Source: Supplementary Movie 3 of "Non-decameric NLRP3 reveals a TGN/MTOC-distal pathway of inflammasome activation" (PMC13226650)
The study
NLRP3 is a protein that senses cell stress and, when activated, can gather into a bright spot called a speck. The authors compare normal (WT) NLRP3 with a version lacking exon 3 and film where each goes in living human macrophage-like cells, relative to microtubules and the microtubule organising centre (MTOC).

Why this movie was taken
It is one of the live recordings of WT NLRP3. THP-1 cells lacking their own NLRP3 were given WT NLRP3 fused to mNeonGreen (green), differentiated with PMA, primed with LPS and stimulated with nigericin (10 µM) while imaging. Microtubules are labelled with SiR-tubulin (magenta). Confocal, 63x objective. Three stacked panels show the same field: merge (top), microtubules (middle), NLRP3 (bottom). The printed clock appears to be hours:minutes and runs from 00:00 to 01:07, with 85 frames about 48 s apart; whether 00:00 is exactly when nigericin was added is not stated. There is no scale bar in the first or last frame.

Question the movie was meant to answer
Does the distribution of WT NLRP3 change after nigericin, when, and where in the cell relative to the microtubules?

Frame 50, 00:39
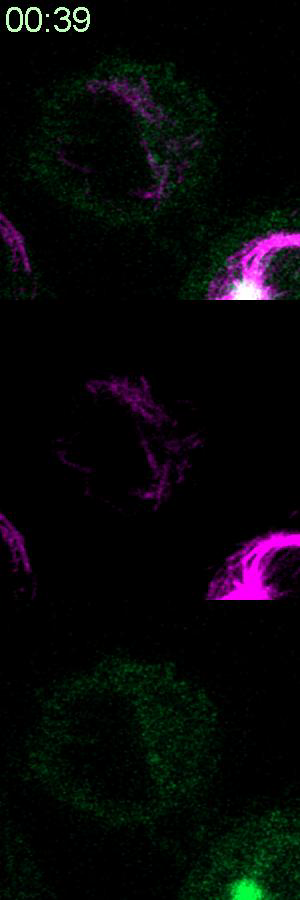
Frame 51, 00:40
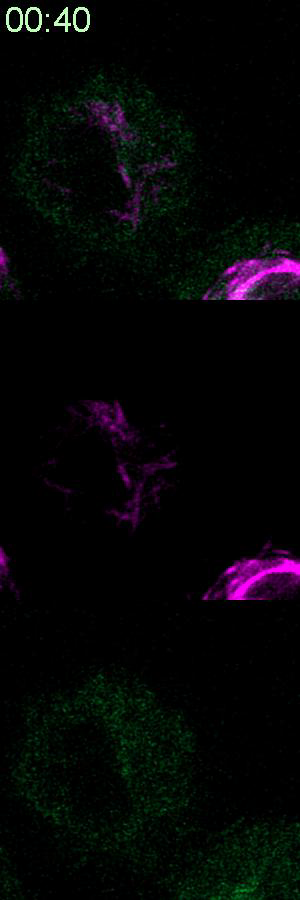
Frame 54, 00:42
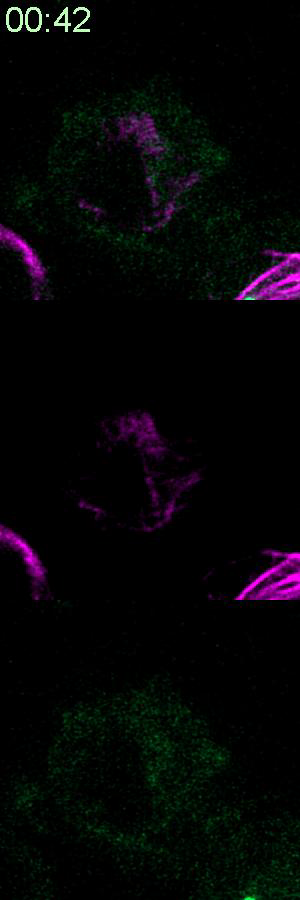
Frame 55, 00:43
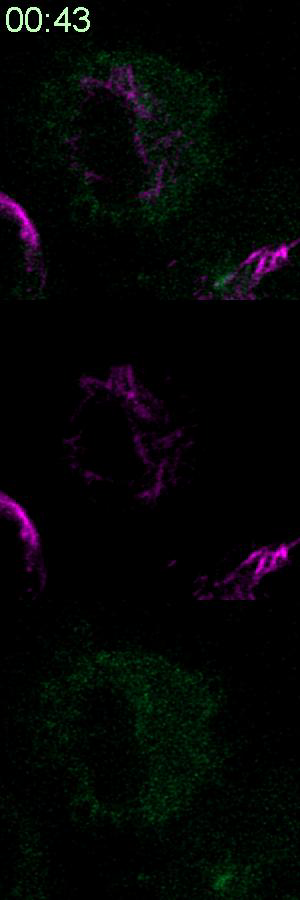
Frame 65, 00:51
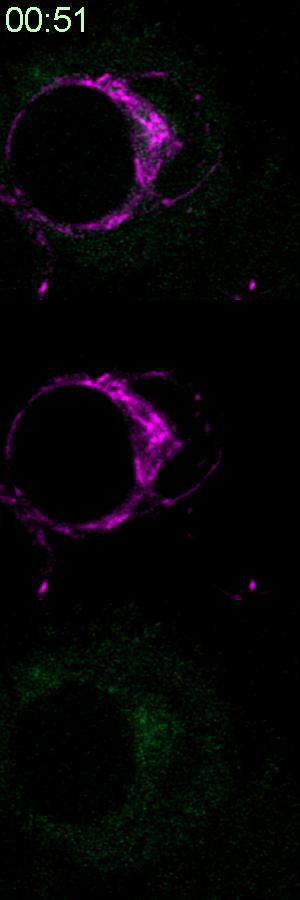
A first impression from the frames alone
Two neighbouring cells with the same WT NLRP3 form specks in different places: one on the MTOC, one far from it. Seen: the lower cell's NLRP3 spot sits on the tubulin hub at 00:39. The upper cell's speck appears at 00:51 to 00:53 outside the microtubule cage, nearly one nuclear diameter from a hub that is in the same section. It never approaches the hub. Known: both centrosomal and non-centrosomal NLRP3 sites occur with nigericin. Inference: one isoform under one stimulus may nucleate at either site, so MTOC delivery is not obligatory for WT NLRP3. The choice may depend on where the NLRP3-bearing membrane lies or on expression level. Only two cells were followed and the lower cell's assembly was not seen.

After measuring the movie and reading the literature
Two neighbouring cells, NLRP3 specks in different places
In this movie one cell carrying normal NLRP3 shows a bright speck far from its microtubule hub, and its neighbour shows one briefly over bright microtubules at the picture edge; the source paper already reports and counts both kinds of site.

What could not be shown comes first. Neither speck's birth is visible: in the upper cell the optical section jumps between frames 63 and 64, and in the lower cell the spot enters the picture already formed. There is no centrosome, ASC or membrane label. The claim rests on one pair of cells.

NLRP3 gathers into a speck when macrophages are stressed, and a widely cited model says it must travel along microtubules to the centrosome first. The first reader saw one WT cell with its speck on the hub and its neighbour with a speck far away.

The distal speck is real (1 of 1 upper cell). It is faint at frame 65, saturated at frame 68 and bright to frame 74, apart from a focus dip at frame 71. It stays 126-151 pixels from the hub, about one nuclear diameter, with the hub in the same section. Cytoplasmic signal surrounds it at frames 65-67 but is nearly gone by frames 68-69, so a neighbour's speck or debris is unlikely, not excluded.

The lower cell's hub speck is weaker than described. A saturated blob is clear in frame 50 only, cut by the picture edge; frame 54 has a fragment and frames 55-56 haze. Its hub centre may lie out of frame. Average green under bright tubulin in frame 1 nearly equals that in frame 50, but the compact shape and the low values in adjacent frames argue against bleed-through.

The three other movies, one event each, fit two sites: WT at the hub, exon-3-deleted outside the ring, WT with microtubules disrupted. None repeats the side-by-side pair.

That MTOC delivery is not obligatory for WT NLRP3 is the paper's own conclusion. This movie is its distal example, Fig. 4A prints this cell, Fig. 3B puts about 45% of WT specks at the MTOC, and Fig. 3 shows both types in single fields. Earlier papers also found specks away from the centrosome. What chooses the site is untested here; the authors propose oligomeric state.

One detail looked new: a hub focus in the upper cell at frames 67-68, beside its distal speck. Further checks weakened it. Total hub green halves and partly recovers with focus, and similar hub foci exist at frames 8-9. Supplementary Fig. 3C already shows a distal speck with weaker NLRP3 over pericentrin in one cell, and Fig. 7F two ASC sites in one macrophage. The finding is already reported and scores low.

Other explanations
1. The distal speck formed elsewhere, possibly at the hub, and moved before 00:51. For: plane jump. Against: faint at 00:51 and brightening far from the hub; authors report no relocation. About 8%.
2. Debris or an overlying neighbour. For: almost no cytoplasmic signal around it at frames 68-69. Against: signal on both sides at frames 65-67. About 10%.
3. The lower-cell blob lies over a saturated microtubule mass, not on the MTOC itself. About 25%; the cropped frame cannot settle it.
4. SiR-tubulin bleed-through makes the lower blob. For: frame-wide average green under bright tubulin is similar in frame 1 (114 against 125). Against: compact saturated shape; far lower green in adjacent frames. About 5%.

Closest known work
PMC13226650 (source, opened: passages, discussion, Figs 3-7, Supplementary Figs 3 and 5): same movie, same conclusion, with counts. Left as new: only the adjacency of these two cells, which Fig. 3 already illustrates in fixed cells.
PMC10636019 (passages opened): ASC/caspase-1 puncta not at MTOC markers in iBMDMs; about a quarter within 2 µm in THP-1; ASC, not live NLRP3.
PMC11310477 (passages opened): centrosome not the predominant speck site but seen in some cells; may be quick and transient.
PMC8907152 (review, passages opened): the centrosome model.
PMC9402428 and PMC13616974: abstract openings only.

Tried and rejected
Tracking the lower speck over 00:39-00:44: fails, one clear edge frame. Timing the distal birth: not possible across the frame 63-64 plane jump and with saturation; picks in frames 60-64 are background. The upper hub focus at frames 67-68 as a new second assembly: not upheld, since total hub green varies with focus and earlier hub foci exist. Core/ring ratio as its test: not specific (3.46 at frame 81). Hub control in Movie 2: the tracker followed the cortical ring, uninformative; Movie 1's visible hub speck was found. Expression level as the chooser: one pair of cells, not testable.

